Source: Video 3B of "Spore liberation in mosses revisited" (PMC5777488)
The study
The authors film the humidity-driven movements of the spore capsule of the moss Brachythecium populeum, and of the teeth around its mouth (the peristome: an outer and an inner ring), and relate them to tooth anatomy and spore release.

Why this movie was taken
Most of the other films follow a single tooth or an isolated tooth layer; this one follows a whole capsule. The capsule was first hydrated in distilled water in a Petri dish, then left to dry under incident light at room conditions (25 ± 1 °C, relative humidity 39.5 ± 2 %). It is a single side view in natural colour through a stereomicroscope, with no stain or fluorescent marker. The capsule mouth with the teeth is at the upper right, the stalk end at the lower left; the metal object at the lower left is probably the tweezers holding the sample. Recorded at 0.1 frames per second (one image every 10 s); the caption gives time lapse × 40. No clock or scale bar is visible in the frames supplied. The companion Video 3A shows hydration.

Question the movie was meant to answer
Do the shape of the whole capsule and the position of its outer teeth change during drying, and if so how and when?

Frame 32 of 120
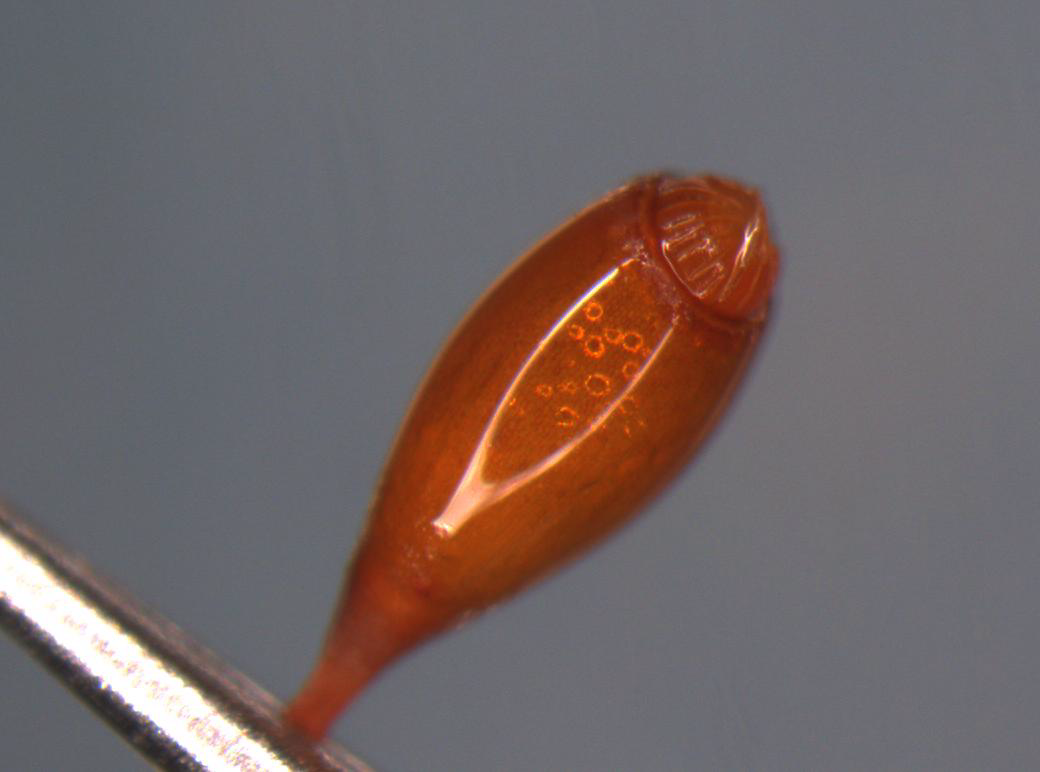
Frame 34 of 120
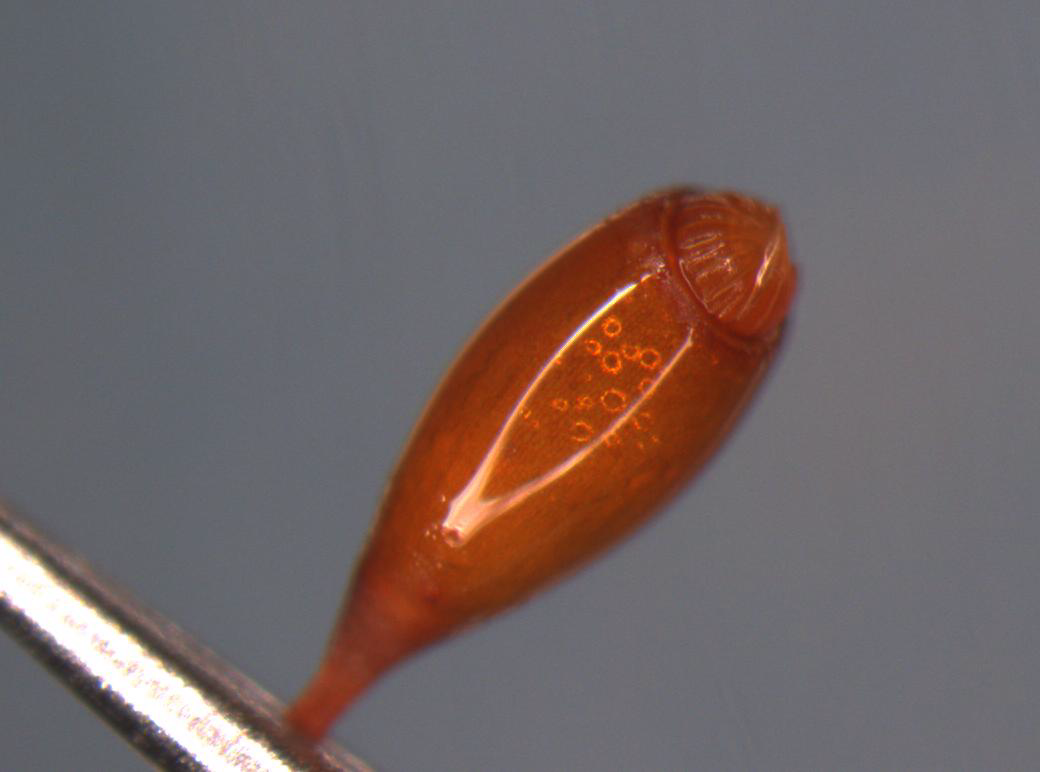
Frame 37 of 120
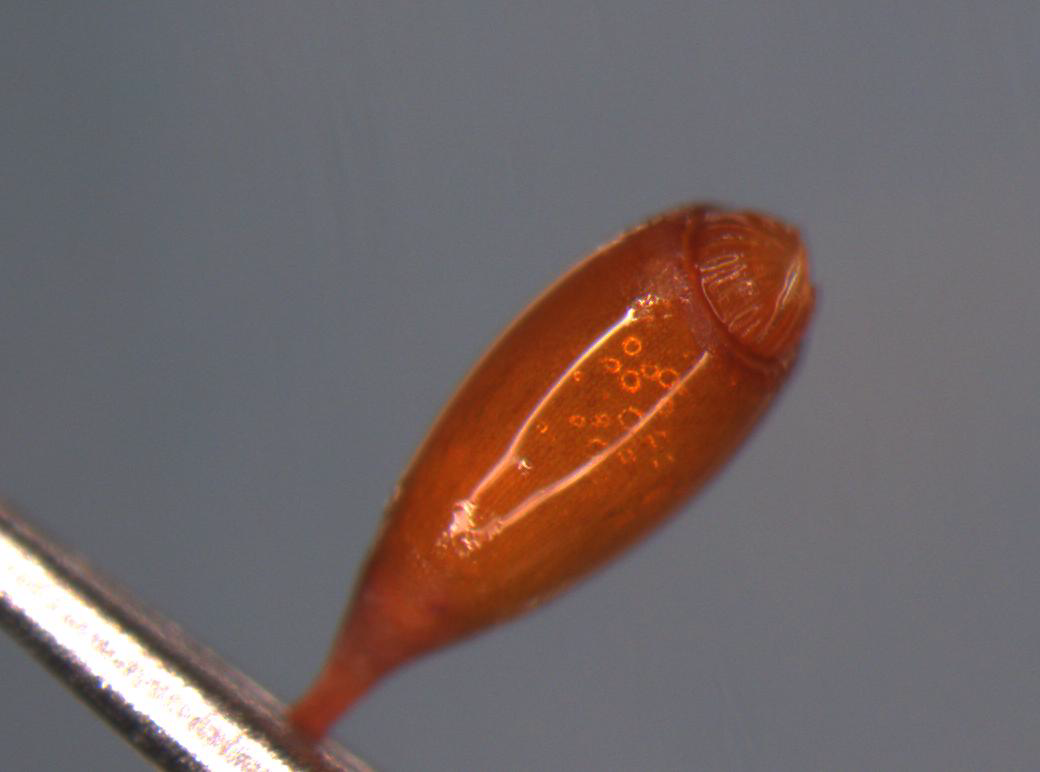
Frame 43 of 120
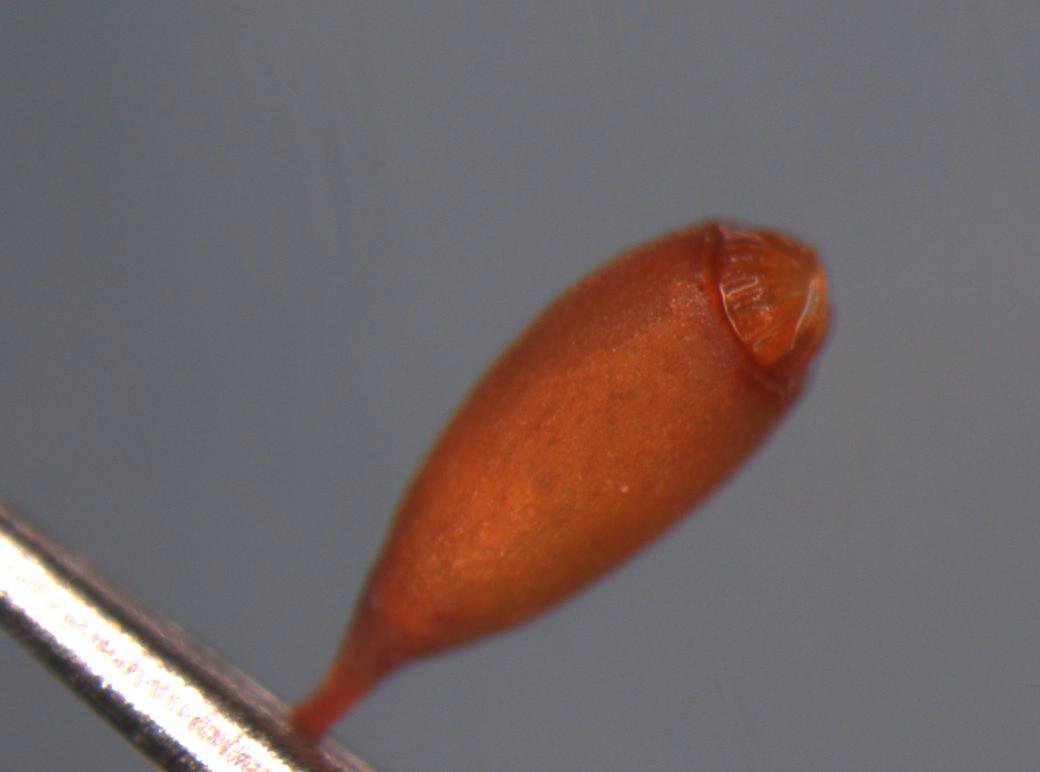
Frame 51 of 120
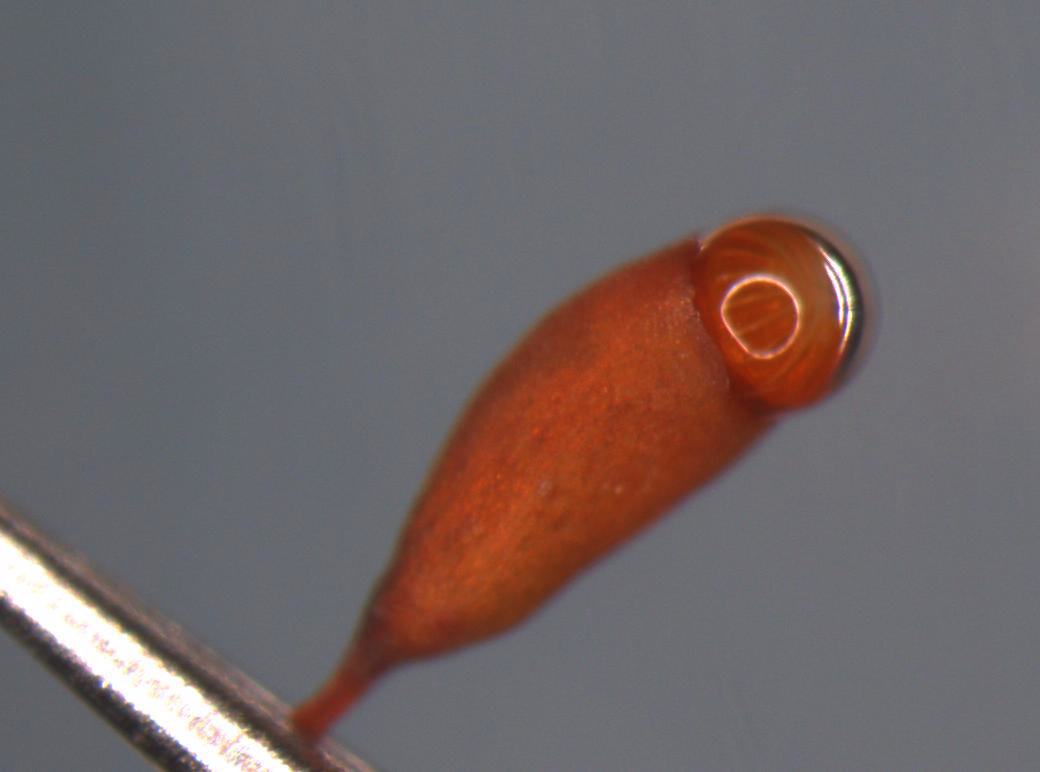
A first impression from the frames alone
The urn's own liquid may act as a timer that holds the mouth shut until the urn is nearly drained. Seen: by frames 31-32 the shared film has broken into streaks between exposed teeth. The streaks persist to frame 43, after the urn has turned matte, and then the bead drowns the teeth again. The teeth emerge only near frame 89-97 and open within about six frames of becoming mostly matte. Inference: liquid from inside rewets the teeth, so opening is tied to emptying of the urn as well as to room humidity, which could avoid exposing wet, clumped spores. The persistent streaks could be early seepage or ordinary capillary retention. A benefit for spores is a guess, and a laboratory soak may load more water than rain does.

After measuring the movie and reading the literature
Squeezed-out droplet rewets moss teeth before they open
In the one soaked moss capsule filmed while drying, water appears to be squeezed out over mouth teeth that had begun to lose their film, and the teeth open only after that droplet has gone, several minutes after most of the capsule's shrinking is done.

The claim rests on one capsule in one movie. The tests that would settle it, wicking away the bead and varying the water load, cannot be run here, so the delay and its purpose remain untested.

What is seen is clear. The water coating pulls off the teeth at frames 27-31, leaving bright streaks that fade until frame 44, when the urn has been matte for about four frames. Liquid then returns at frame 45 and grows into a bead, which peaks near frame 59 and is gone by about frame 88. The teeth pale, stay closed through frame 101, and open at 102-103. Drift and focus do not explain this.

The bead's source is inferred. The urn narrows fastest while the bead grows, at about twice the earlier volume loss, and landmark-free widths agree. The bead's gain plus ordinary evaporation roughly accounts for the loss, within the error of treating a buckling urn as round. The authors also say it is squeezed out. One result does not fit simply: contraction nearly paused just before the bead appeared.

The 'timer' needs correction. Body widths are 88-92% contracted by frame 65, yet opening comes 36 frames (6 min) later. What opening follows is loss of the bead and then about 90 s of tooth drying. The inside of the urn cannot be seen, so 'nearly drained' is unproven. The teeth were also not ready to open when re-flooded: at frame 44 they were as low in gloss as before opening, but translucent and darkening, whereas before opening they turned pale and fibrous. The bead probably prolongs closure, by an unknown amount. It also shrinks abruptly at frames 85-86, by spreading or being drawn in, so evaporation is not its whole end.

None of the four other movies opened shows a bead, and none repeats the test: hydration, a single tooth twice, and a capsule whose teeth alone were wetted.

The source paper already reports the core: a droplet squeezed through the closed teeth, and flicking 'only after evaporation of the water droplet' with constriction nearly complete. Fig 6B displays the sequence and Fig 8B the width; Figs 3, 7 and 9 do not add the timing. Its proposed role is carrying spores. Unstated are the renewal of a retreating film and the long gap after contraction; protection from releasing wet spores is a guess. Searches found no other account, but older bryology was not read. The finding is mostly reported, with one timing correction.

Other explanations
1. Teeth open on their own drying and room humidity; the bead is incidental. For: a single tooth on a stripped capsule opens without a bead, within about 14 s in the paper's trace; tooth shape follows humidity with a 60-70% threshold. Against: drowned teeth cannot dry, so the bead should matter here. As sole cause of timing 0.2.
2. First-pass streaks are early seepage. For: they persist 13+ frames (f31-44) against about 5 (f89-93) later, without paling. Against: water on the urn until f39 and ordinary groove retention would do the same. Seepage contributes 0.4; retention alone 0.6.
3. Capillary adhesion helps hold the teeth shut. For: in 2A the tooth leaves as a liquid web breaks. Against: in 3B they stay shut about 9 frames after the gloss plateau, though thin water could remain. Contributor 0.25.
4. The bead is outer film running up to the mouth. For: an outer film existed. Against: the urn is already matte at f40-44 before the bead grows, and growth matches urn shrinkage. 0.04.
5. The bead's last part is drawn back into the urn at f85-86. For: a drop about five times the usual step, also landmark-free. Against: spreading over rim and grooves could look the same; no urn widening is seen. 0.35.

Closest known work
Nearest: PMC5777488 (opened), the same movie. Same: squeezed droplet, opening only after its loss, contraction nearly complete by then. Left as new: that an already retreating film on the teeth is renewed, its timing, and that contraction mostly finishes about 6 min before opening. The paper proposes spore transport, not delay.
PMC6303758 (passages opened): full peristomes start opening near 90% RH on drying. Same drying-driven opening; no droplet in the passages returned.
PMC10656297 (passages opened): Regmatodon; capsule shrinkage pushes spores to the mouth. Similar squeezing, of spores; no droplet in the passages returned.
PMC11282784 (term search): only a citation of the source paper came back.
Johansson et al. 2016 and Ingold 1959, cited by the source paper, were not read.

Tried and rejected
- Gloss alone as proof that teeth were dry enough at f44: rejected. Contrast matches f93-99, but brightness and texture show wet teeth; no delay can be quoted.
- Defocus or drift as the cause of fading streaks: rejected.
- Urn contraction as the immediate gate: not supported on timing, though slow narrowing near the stalk continues.
- First f38-44 urn fit discarded for segmentation spikes and repeated with a median filter and landmark-free widths.
- Video 4 as proof that closure needs no bead: withdrawn, because Methods say its teeth were wetted with a droplet.
- The f51-52 jump is a sudden shift of the capsule; bead growth is continuous across it. Not pursued.

